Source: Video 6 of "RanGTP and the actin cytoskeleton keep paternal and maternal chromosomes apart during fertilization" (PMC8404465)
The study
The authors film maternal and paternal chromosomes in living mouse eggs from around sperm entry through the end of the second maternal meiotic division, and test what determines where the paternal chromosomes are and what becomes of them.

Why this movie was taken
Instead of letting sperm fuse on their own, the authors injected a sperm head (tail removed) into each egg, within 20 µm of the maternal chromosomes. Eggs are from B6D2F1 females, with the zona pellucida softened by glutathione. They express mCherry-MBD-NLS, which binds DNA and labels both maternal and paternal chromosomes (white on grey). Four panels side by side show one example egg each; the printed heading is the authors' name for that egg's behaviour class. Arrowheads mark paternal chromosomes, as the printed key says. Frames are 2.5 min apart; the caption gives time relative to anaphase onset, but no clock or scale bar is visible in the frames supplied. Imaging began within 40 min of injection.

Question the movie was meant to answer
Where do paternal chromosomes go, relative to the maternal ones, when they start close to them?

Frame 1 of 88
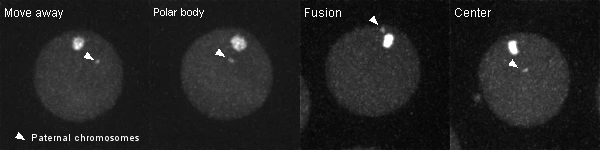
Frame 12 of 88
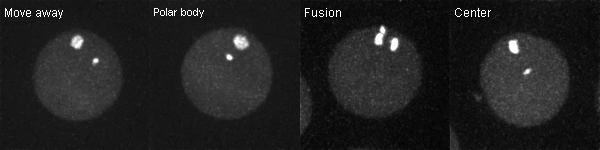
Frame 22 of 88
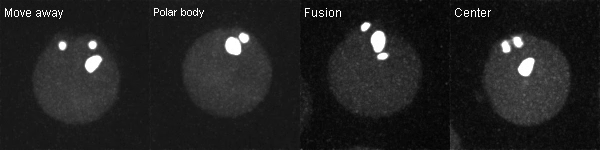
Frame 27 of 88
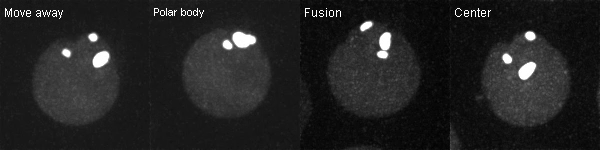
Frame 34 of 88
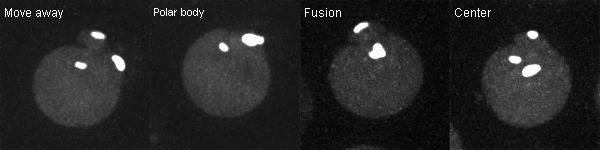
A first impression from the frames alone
The maternal set nearer the paternal chromatin may be the one that is expelled. When the sister sets separate parallel to the cortex, either could in principle go out. In Fusion, the set abutting the paternal DNA at frames 12-13 becomes the polar-body set. In Move away, the set above the paternal mass at frames 15-22 goes out and the farther one goes in. In Center, the slightly nearer set at frames 22-23 goes out, by a small margin. Polar body is unresolved early because its spindle points along the line of sight, though its expelled set is the one lying with the paternal mass. The notes treat rotation as acting on the paternal DNA; this pattern suggests the reverse, that paternal chromatin biases the direction of rotation. It could do so by adding RanGTP-driven cortical polarization on its side, or by obstructing the other direction. With so few eggs, chance remains a real alternative.

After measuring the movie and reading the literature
Sperm DNA does not visibly choose polar-body set
In two of four sperm-injected mouse eggs the maternal chromosome set clearly nearer the sperm DNA was the one thrown out, but three eggs in the paper's other movies, one of them also sperm-injected, did the opposite, so no rule is visible.

The test this claim needs, 3D distances in many injected eggs with sperm-free controls, cannot be run on these projected example movies. The measurements that could be made do not support a rule.

When a mouse egg finishes its second meiotic division, two sister sets of maternal chromosomes part under the cell surface. The spindle then swings, so that one set leaves in the polar body. The first reader proposed that the set nearer the sperm DNA leaves, and that the sperm DNA may steer the swing.

In this movie that order is clear in 2 of 4 eggs. In 'Fusion', the set that later leaves is 10.0 px from the paternal spot and the other 15.4 (frame 11). In 'Move away' the figures are 18.9 and 29.7 (frame 16). 'Center' leans the same way for three frames, by 1-2 px, then reverses. 'Polar body' is unreadable at onset. Counting the lean, all 3 readable eggs agree, which chance gives one time in eight.

Across the other movies, three eggs go the opposite way. Video 9's control egg was also injected beside the spindle. Its paternal DNA abuts the inner set, and the far set leaves (43.8 v 25.5 px). Its spindle was already tilted (0.79 v 0.59 of the radius), so it excludes a fixed rule but not a weak bias. Videos 7 and 4, with distant natural sperm, are also opposite, but bear little on a short-range effect. Video 8's control is a tie.

The swing needs no sperm. In ethanol-activated oocytes, PMC8448345 found spontaneous symmetry breaking; the discarded set was not predetermined, though the set starting closer to the cortex tended to leave (76.4%). I could not reproduce that cortex bias here: by in-plane position it is 2 eggs for, 2 against and 3 level. So these movies do not show what decided each egg's direction.

A steering role is conceivable, since sperm chromatin and DNA beads polarize the egg cortex (PMC2746308). No cortical signal is recorded in this movie, and blocking fits poorly in 'Fusion', where the sperm DNA starts outside the expelled set. The source figures opened plot class, initial position and minimum distance, not which set leaves; the text read does not ask.

Verdict: most likely a small-sample coincidence. The authors' data on 41 close-injected eggs (Fig 6B) might test for a weak bias.

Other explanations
(1) Paternal chromatin biases rotation toward expelling the nearer set through cortical polarity: about 7%. For: Fusion and Move away, and the lean in Center. PMC2746308 shows that injected sperm chromatin or DNA beads induce cortical cones or caps. Against: V9 DMSO at close range. Needed tests not available: actin or Ran signal in injected eggs, DNA-free sham, depth data.
(2) Obstruction without signalling: about 5%. Fits Move away. In Fusion the paternal DNA starts outside the expelled set (0.94 R at frame 11), where it cannot block inward movement; in V9 the mass touches the set that moves in.
(3) Pre-existing tilt toward the cortex decides: fits V9 DMSO strongly and V7 weakly; in-plane order is opposite in Move away and V8 DMSO, and level in Fusion, Center and V4. About 8% as the sole cause of these outcomes; as one source of bias it belongs to the best explanation.
(4) Projection artefact in the nearer/farther order: possible for Center and unreadable in Polar body; unlikely to remove Move away (ratio about 1.6-1.9). A measurement caveat, not given a share.

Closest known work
PMC8448345 (opened): nearest. Same: which sister set is discarded in mouse anaphase II and what sets the direction. Differs: ethanol-activated oocytes without sperm; direction called stochastic, with extruded cluster tending to start closer to cortex (76.4%). What is left: whether nearby paternal chromatin adds a bias; this movie does not establish that.
PMC2746308 (opened): injected sperm chromatin and DNA beads induce cortical cones and, after delay, ectopic polar bodies. Differs: placed distant from the MII spindle; no rotation-direction test in the passages read.
PMC3179692 (abstract only): chromosome-induced cap and ring forces in second polar body extrusion.
PMC11288632 (abstract only): capture of sperm contents by the C. elegans meiotic spindle; not direction.

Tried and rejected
Thresholding alone merged touching sets; a watershed split was used for Fusion, V8 and V9. Fusion frame 12 was over-split, so frames 11 and 13 are quoted. Polar body could not be resolved at onset either way and was dropped. The in-plane cortex-distance rule was tried as the explanation and did not hold (2 for, 2 against, 3 level). Late-frame distances were rejected as the test because the order changes as masses move (Fusion frames 18-20, Center frames 24-25). V8 DMSO was not counted: margin under 5% at the split, then reversed. V4 has two sperm and is scored only against the mass visible at onset.

